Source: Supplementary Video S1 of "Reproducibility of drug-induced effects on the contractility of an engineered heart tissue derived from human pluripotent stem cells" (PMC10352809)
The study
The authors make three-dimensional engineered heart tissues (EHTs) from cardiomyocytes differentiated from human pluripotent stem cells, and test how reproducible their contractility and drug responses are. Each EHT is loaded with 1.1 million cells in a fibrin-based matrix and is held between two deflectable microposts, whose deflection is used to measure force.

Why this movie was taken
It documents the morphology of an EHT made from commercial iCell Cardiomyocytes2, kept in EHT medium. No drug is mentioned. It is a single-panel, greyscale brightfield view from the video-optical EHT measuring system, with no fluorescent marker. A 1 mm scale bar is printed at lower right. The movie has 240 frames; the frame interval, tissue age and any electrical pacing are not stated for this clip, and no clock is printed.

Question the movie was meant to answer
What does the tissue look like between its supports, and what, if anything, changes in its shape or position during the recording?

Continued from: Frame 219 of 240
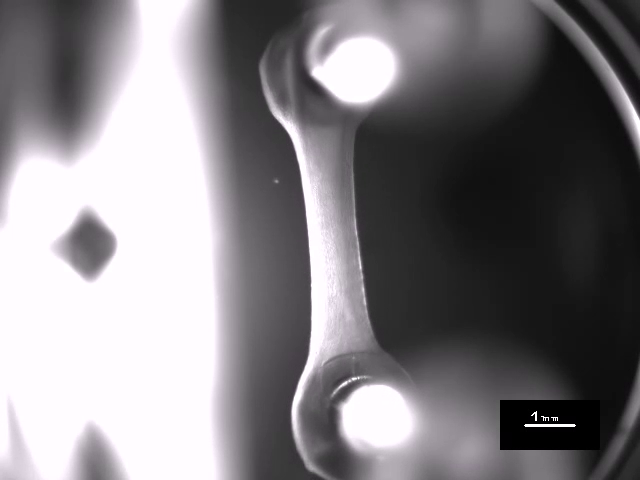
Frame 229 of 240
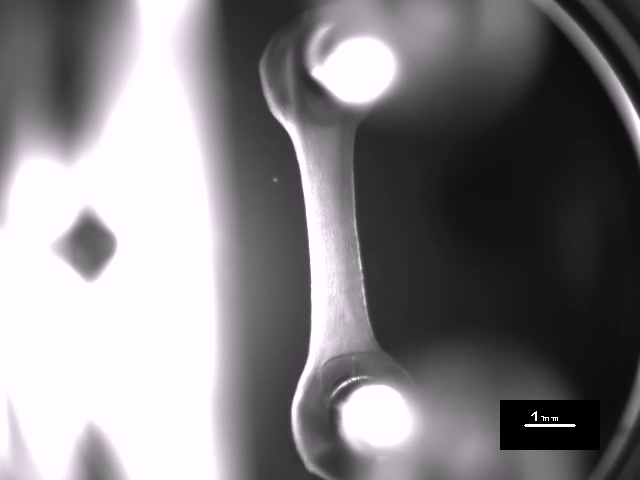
The muscle stays in diastole throughout this interval, with no early beat, aftercontraction or local twitch in any frame examined. Both loops, the crescent beside the lower post and the edges of the shaft hold their places from 219 to 229, so the sideways settling after the seventh twitch has ended, as it did after earlier beats. Only the loose speck still creeps a few hundredths of a millimetre through the medium.

The tissue has now been still since about frame 212, giving at least 17 quiet frames in a cycle of about 30. In working heart muscle, such a pause lets calcium stores reload and release channels recover. That would help explain why each twitch here has looked about equally strong, though calcium is not imaged. The eighth twitch is not yet due, so this silence does not indicate slowing; a start near frame 232 would keep the rhythm.

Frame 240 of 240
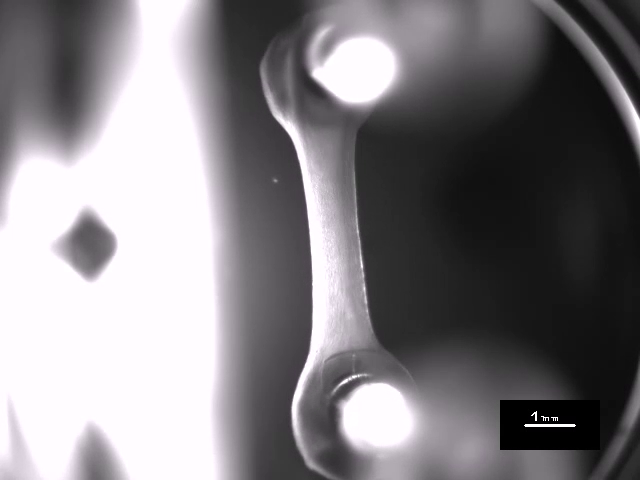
The muscle fires its eighth twitch and is almost fully relaxed when the recording ends. It is at rest at 230, just starting to shorten at 231, more than four-fifths shortened by 233, most shortened near 234 and only slightly re-lengthened at 236. It is roughly 60% recovered at 238 and 90% at 240. The lower loop again moves inward by about 0.47 mm, exposing the post's flank, then has about 0.05 mm left to return. The shaft is still offset sideways by about 0.03 mm, close to its largest offset in this beat, so the last part of relaxation is not yet complete.

Across the movie, the tissue keeps its compacted strip shape, its grip on both posts and its resting length, changing only through brief, reversible beats of nearly equal size. Beat spacing averages 30.1 frames and ranges from 29.3, for this last beat, to 31.1. This suggests well-coupled cells with repeatable calcium release. If the frames are evenly spaced, the wandering intervals fit spontaneous pacemaking better than fixed-rate pacing, but without a frame interval or stimulus marker neither the beating rate nor the source of the rhythm can be settled.

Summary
The cardiomyocytes and their fibrin matrix form one compacted muscle strip looped around two flexible posts. In heart muscle, an action potential raises calcium, myosin shortens the cells, and relaxation follows as calcium is cleared; here the bent posts also help re-stretch the strip. The tissue beat eight times, peaking near frames 23.5, 54, 85, 115, 145, 175, 205 and 234. Each time both loops moved inward, the lower by about 0.48 mm and the upper by about 0.32 mm, or 0.8 mm in total over a span of nearly 7 mm, and the shaft thickened by about 0.1 mm. Shortening took three or four frames. Relaxation took about seven or eight, starting slowly, then speeding up, with a slower tail. Between beats the muscle lay still for roughly 20 frames, with no visible extra beat or aftercontraction. Beat size varied by less than 2% and twitch duration by about 1%, which suggests repeatable calcium release. The smooth single pull fits well-coupled cells, but both ends moving together is weak evidence for this, because tension reaches both posts at once. Calcium, voltage and sarcomeres were not imaged.

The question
The movie answers this clearly for visible shape and position. Between its supports the tissue is an intact, taut strip with a smooth waist about 1 mm wide, broadening into a loop around each post. A day-1 tissue in the same paper's Video S2 is about 2.5 mm wide, which fits strong compaction by the time of this recording. Its resting shape is nearly identical at frames 1, 78, 134 and 189, so there is no visible creep, tearing or lasting slip. What changes is brief and reversible: the loops draw inward, the shaft thickens and shifts slightly sideways, then all return (frames 19–31, 110–124 and 201–212 show this well). Frame 240 catches the eighth relaxation about 90% complete. The movie only partly answers functional questions: without frame interval, post stiffness or stimulus marker, rate, force and rhythm source remain unknown.

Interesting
First, the beat intervals wander: 30.7, 31.1, 29.5, 30.3, 30.0, 30.1 and 29.3 frames. Each is timed to about a tenth of a frame, so this is not sampling error, whereas the day-90 tissue in Video S4 keeps its interval to about 0.1%. Beat-rate variability is known in spontaneously beating stem-cell cardiomyocytes (PMC6773847), so spontaneous pacemaking is the better fit here, but uneven frame capture is not excluded. A longer recording with timestamps and a stimulus log would test it.

Second, relaxation starts slowly and then accelerates. Cross-bridges may hold force while calcium begins to fall, before post recoil dominates; isolated heart myofibrils also relax slowly and then quickly (PMC7932984). The shape is fairly certain and the cause is not. Simultaneous calcium imaging and force recording, on posts of different stiffness or with calcium reuptake into stores slowed, could separate these contributions.

Third, the shaft shifts sideways in every beat, most (0.03 to 0.04 mm) late in relaxation, and further than at the same loop position during shortening. Elastic off-axis post bending alone would not give this difference, so uneven release across the strip's width or viscous lag in tissue or posts may contribute. I am fairly confident in the motion, less so in its cause. Tracking both posts in two axes and staining for sarcomere alignment would help. The unequal travel of the two loops probably reflects loop height or post stiffness (in other devices bending depends on tissue height, PMC12683227), and calibrating each post would show which.

